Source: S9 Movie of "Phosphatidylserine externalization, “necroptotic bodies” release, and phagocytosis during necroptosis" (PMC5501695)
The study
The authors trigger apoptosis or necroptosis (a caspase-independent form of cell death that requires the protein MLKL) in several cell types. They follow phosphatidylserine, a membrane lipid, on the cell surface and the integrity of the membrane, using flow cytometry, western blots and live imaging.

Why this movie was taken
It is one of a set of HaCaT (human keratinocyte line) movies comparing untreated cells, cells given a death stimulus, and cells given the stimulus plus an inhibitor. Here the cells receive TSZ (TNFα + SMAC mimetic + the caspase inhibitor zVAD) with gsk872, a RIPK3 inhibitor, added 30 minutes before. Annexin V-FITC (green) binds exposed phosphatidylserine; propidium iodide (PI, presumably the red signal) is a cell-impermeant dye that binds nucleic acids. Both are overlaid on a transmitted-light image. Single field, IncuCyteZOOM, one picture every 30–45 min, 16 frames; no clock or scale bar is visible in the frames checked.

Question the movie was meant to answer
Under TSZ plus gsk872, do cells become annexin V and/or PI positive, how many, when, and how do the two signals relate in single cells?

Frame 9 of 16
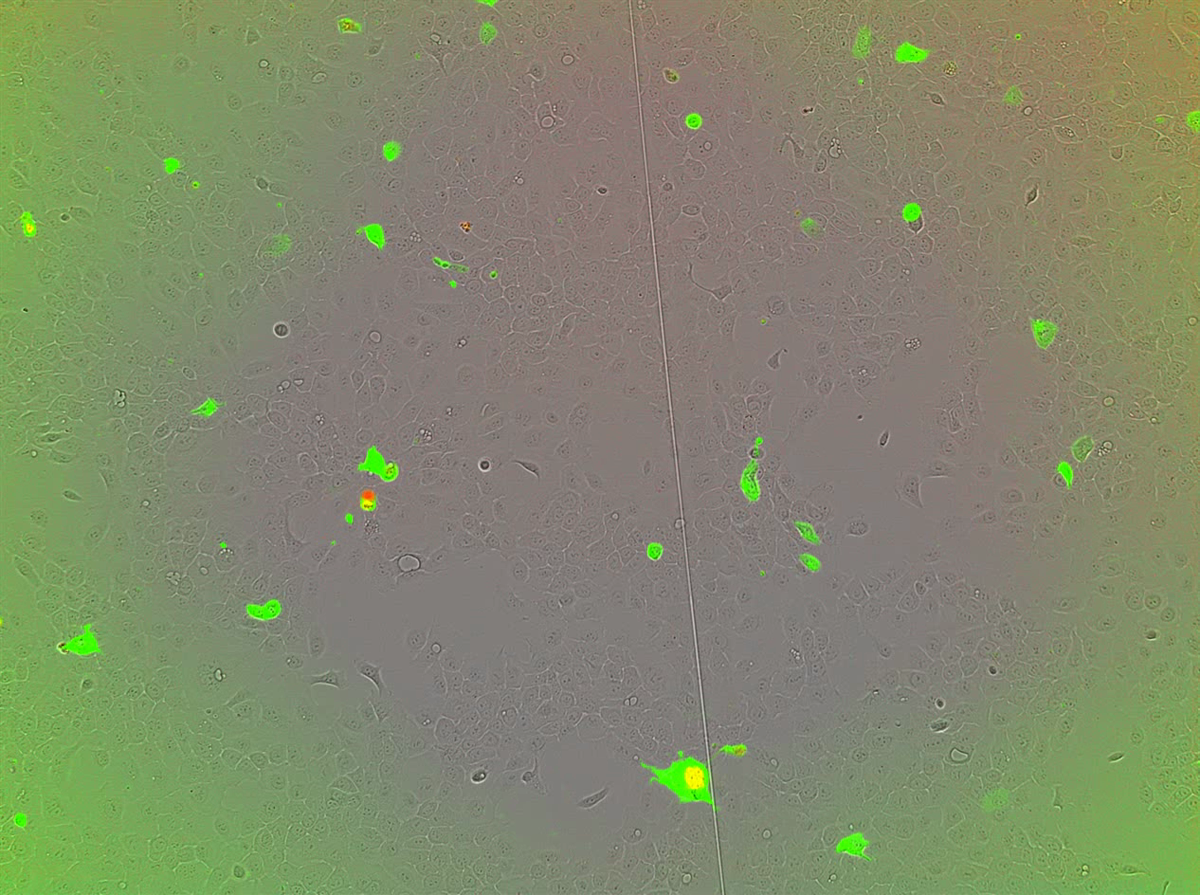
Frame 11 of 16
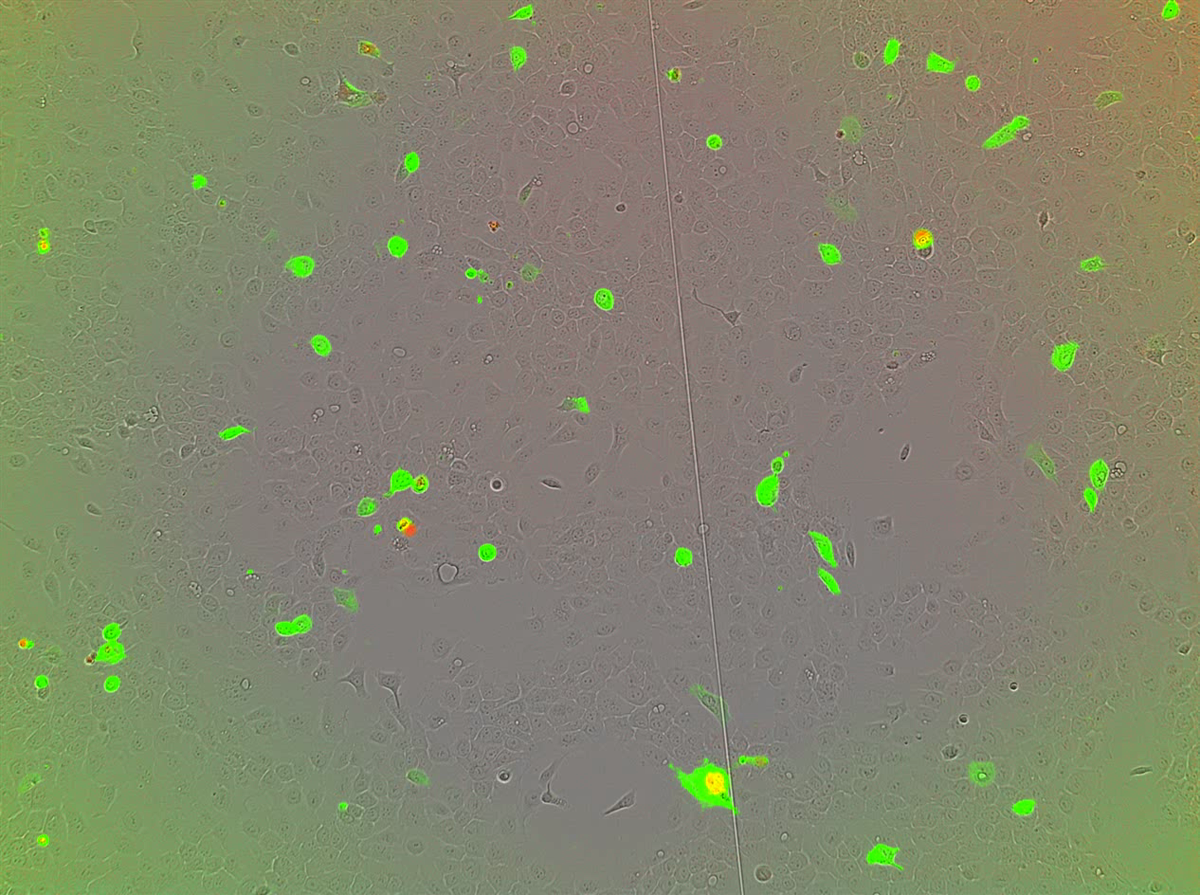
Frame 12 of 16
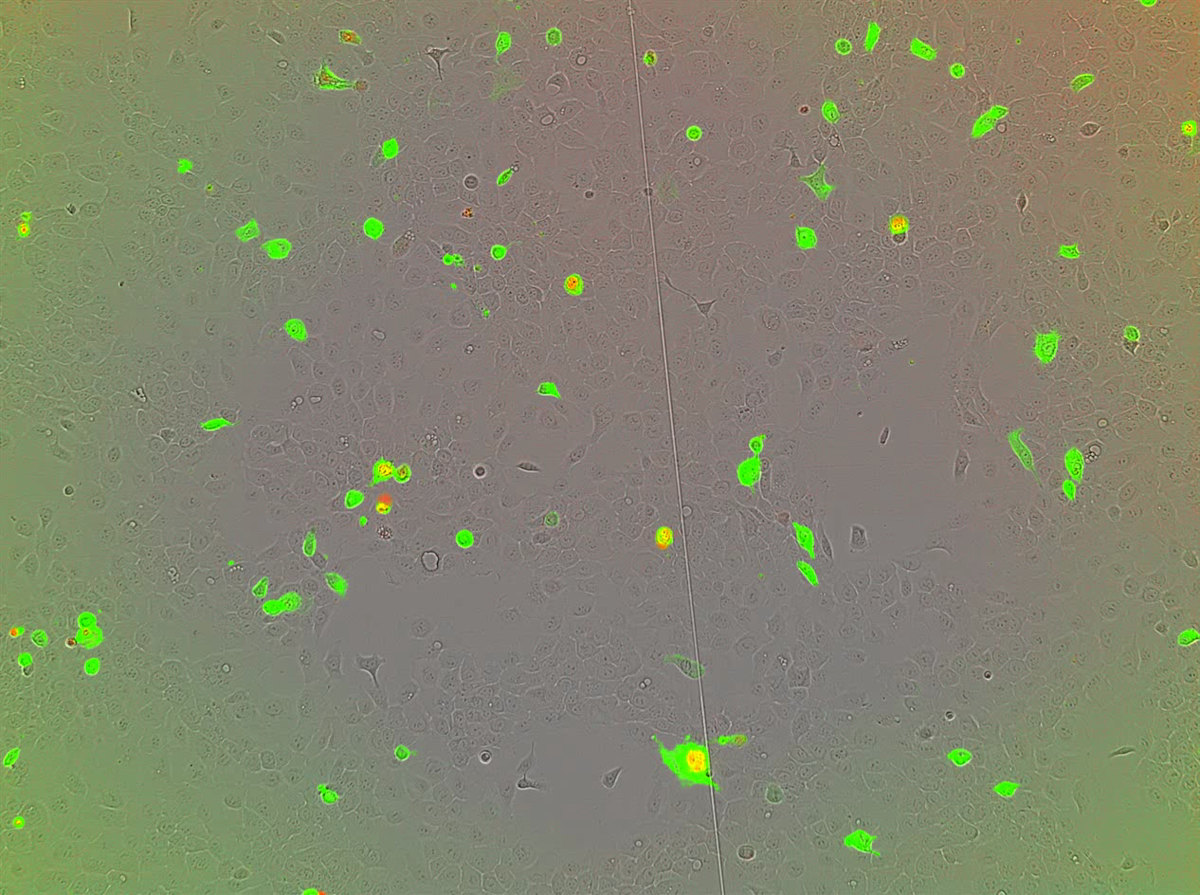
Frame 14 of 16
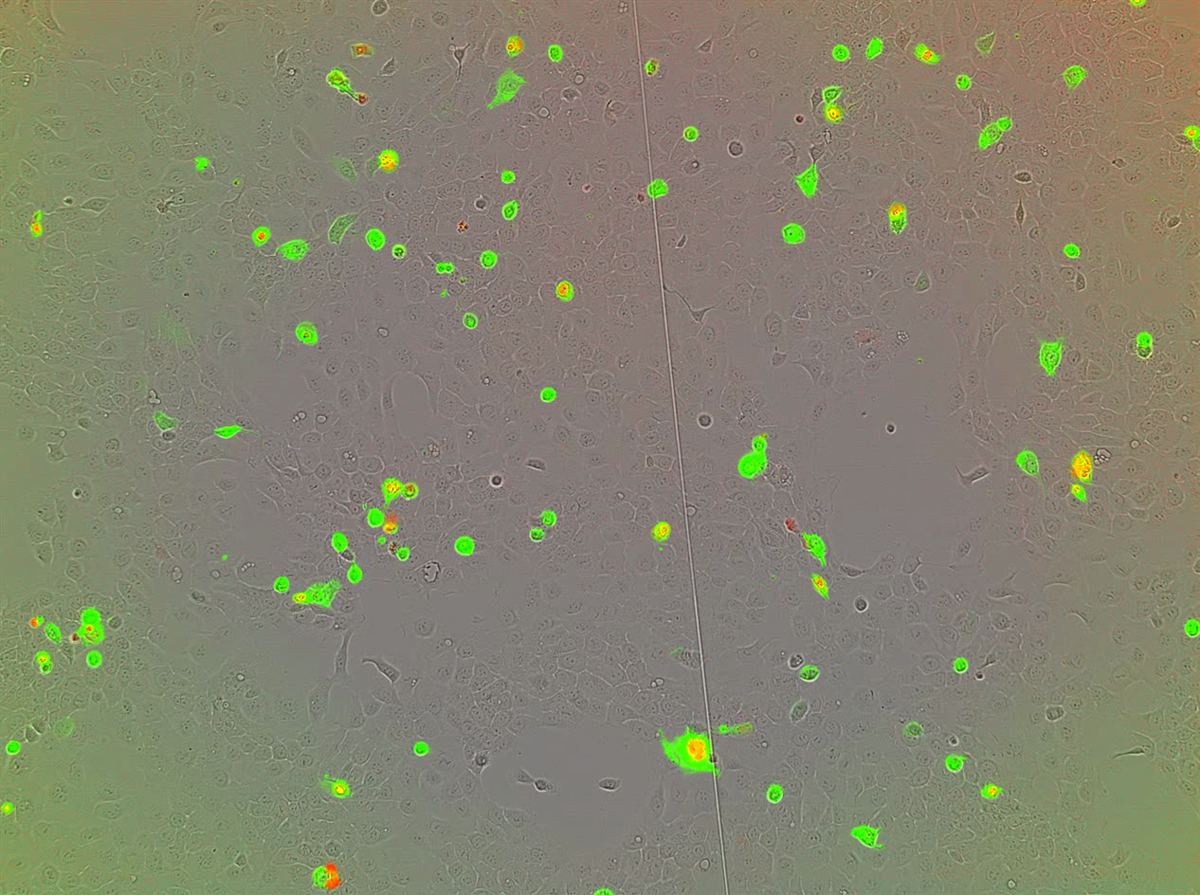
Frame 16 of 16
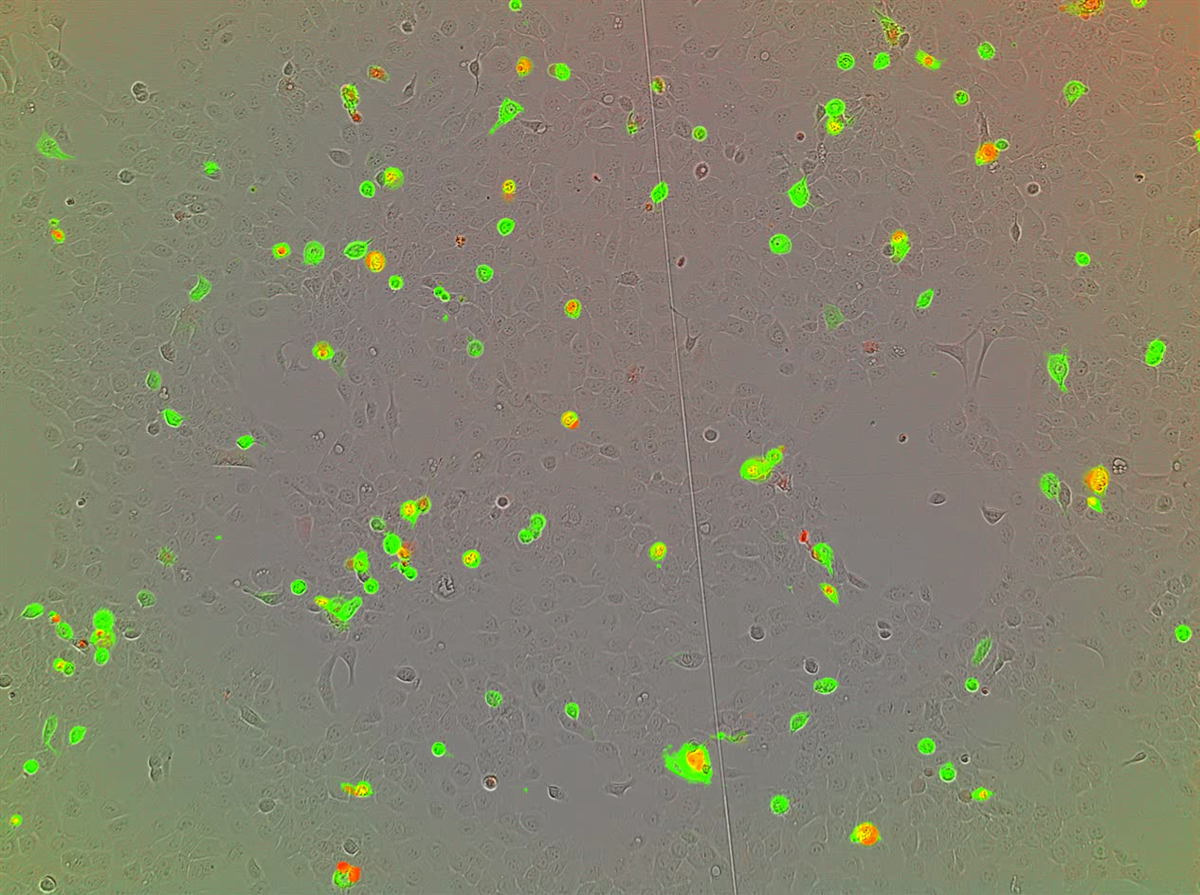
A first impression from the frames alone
One spread keratinocyte gains and then loses surface annexin V without rounding or taking up PI. Frames: the cell becomes faintly annexin V-positive at frame 10, peaks around frames 11-12, fades through frames 13-15 and is almost unlabelled at frame 16. It keeps a flat outline and never shows clear PI. Nearly every other faint spread cell I can follow goes the other way, becoming bright, often contracting, and sometimes later PI-positive. Established: phosphatidylserine exposure can be reversible, and labelled membrane can be shed or re-internalized. Inference: with RIPK3 only partly active, this cell may have crossed the exposure step and come back. The elongated PI-positive neighbour of the large cell also loses annexin V, and the background haze drops over the same frames, so a local or probe effect must be excluded.

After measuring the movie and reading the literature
A skin cell briefly shows a death signal
In skin cells given a death stimulus plus a drug that blocks most of the killing, one single flat cell gained a surface 'dying' label and lost most of it over about seven frames, shrinking but without clear uptake of the dye that marks leaky dead cells; whether it recovered is unknown.

First, what could not be tested: the movie is a rendered overlay, so raw annexin V intensity is unavailable; it ends at frame 16, so survival is unknown; and MLKL was not measured in this cell. The claim rests on 1 cell in 1 movie.

What is seen: in the TSZ+gsk872 field, a flat keratinocyte above the large PI-positive cell is unlabelled through frame 8, shows a trace of annexin V at frame 9, is labelled across its outline at frame 10, peaks at frame 11 and then loses label until a faint cap at one tip remains at frames 15-16. It shortens into a compact spindle meanwhile, so the first reader's 'flat outline' is only partly right. There is no clear PI: nuclear red sits slightly above the null in every frame, without a steady rise, and far below the PI-positive cell.

The main danger was the display. Edge haze halves over the same frames, as it also does in TSZ, TS and NSA once many cells are bright, which suggests rescaling (inference). Divided by haze, the cell still loses about 87% of its peak, while another faint cell brightens. The elongated PI-positive neighbour also dims by about half, but later. The end value is within the scatter of null boxes, so complete loss is not proved.

Repeats: 0 clear cases in 5 other HaCaT movies, 4 of them searched. In NSA one object faded, but it separated from a bright corpse and shrank to a spot. The search covers crowded fields and edges poorly, so no rate follows.

The best reading is transient phosphatidylserine exposure without permeabilisation, at about 50%. Labelled material from a neighbour, or a dying cell caught before PI entry, remains possible. The cause is untested. Fig 1I shows weak phospho-MLKL with gsk in HaCaT, which makes weak MLKL signalling possible; but in U937 the paper found that NSA, not gsk872, partly rescued annexin V-positive cells, which counts against a RIPK3-block explanation.

The idea is known. The source paper reports loss of annexin V staining and survival in U937 populations under MLKL inhibition and proposes internalisation or vesicle release. A review opened here describes restored asymmetry and regrowth after RIPK3 or MLKL inactivation. What remains new is one single-cell example in an adherent keratinocyte under continuing stimulus. It deserves a look at raw data and longer follow-up, not a claim of recovery.

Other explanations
1. Labelled material on or under the cell (membrane from a dying neighbour, or a thin labelled cell sliding off): 22%. For: label lasts longest at one edge. Against: green matches the cell outline in frames 10-12 and moves with it; no fragment is seen leaving.

2. The cell is still dying, and contraction with loss of labelled membrane came before a PI entry not yet seen: 18%. For: it shrinks, the red offset is slightly above null, and the movie ends. Against: no clear PI in seven frames (10-16); dying cells here usually brighten.

3. Display scaling or loss of free probe: 7%. For: haze halves, and the elongated neighbour also dims late. Against: about 87% loss remains after correction, it precedes that neighbour's dimming, and a nearby cell brightens. Haze also drops in the TSZ, TS and NSA movies, which fits rescaling (inference).

4. Misregistration or a swap of cells: 3%. Scratch and nearby debris give a consistent track.

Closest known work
Nearest opened: PMC5501695 (source; text passages, Figs 1, 5, S6). Same: annexin V staining can be lost, and cells survive, after exposure. Differs: U937 flow populations, MLKL inhibitor added afterwards, no single-cell trace.

PMC6819419 (review, opened): PS-exposing necroptotic cells 're-established PS asymmetry', regained morphology and grew after RIPK3 or MLKL inactivation; ESCRT-III sheds annexin V-positive bubbles. Same process; differs in sorted cells with switchable inactivation. The primary papers behind it were not opened.

PMC6551822 (opened): authors' commentary; such cells are not committed to die.

PMC7305196 (opened in passages): HT29 live imaging; annexin V sites grow and persist after death, protrusions are shed or retained.

PMC9622947 (ESCRT repair review): abstract only.

Left as new: only a single-cell example of label gain and loss in one adherent keratinocyte, with stimulus still present and RIPK3 inhibitor given beforehand.

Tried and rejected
Whole-image phase correlation gave inconsistent alignment and the first patch median gave NaN; both replaced by patch voting. Small bright faders inspected in NSA and Nec-1s were drifting or transient spots and moving corpses. The small main-movie faders were specks or an unclear object. A second faint object in the main movie (173,331) is seen only at frames 14-16 and is unclear. The NSA object (131,254) separates from a bright corpse and falls from 38514 to 7958, shrinking to a spot: debris or engulfment is as likely as recovery. A late NSA faint spread cell brightened instead. Hits in the untreated well were a PI-positive round cell.

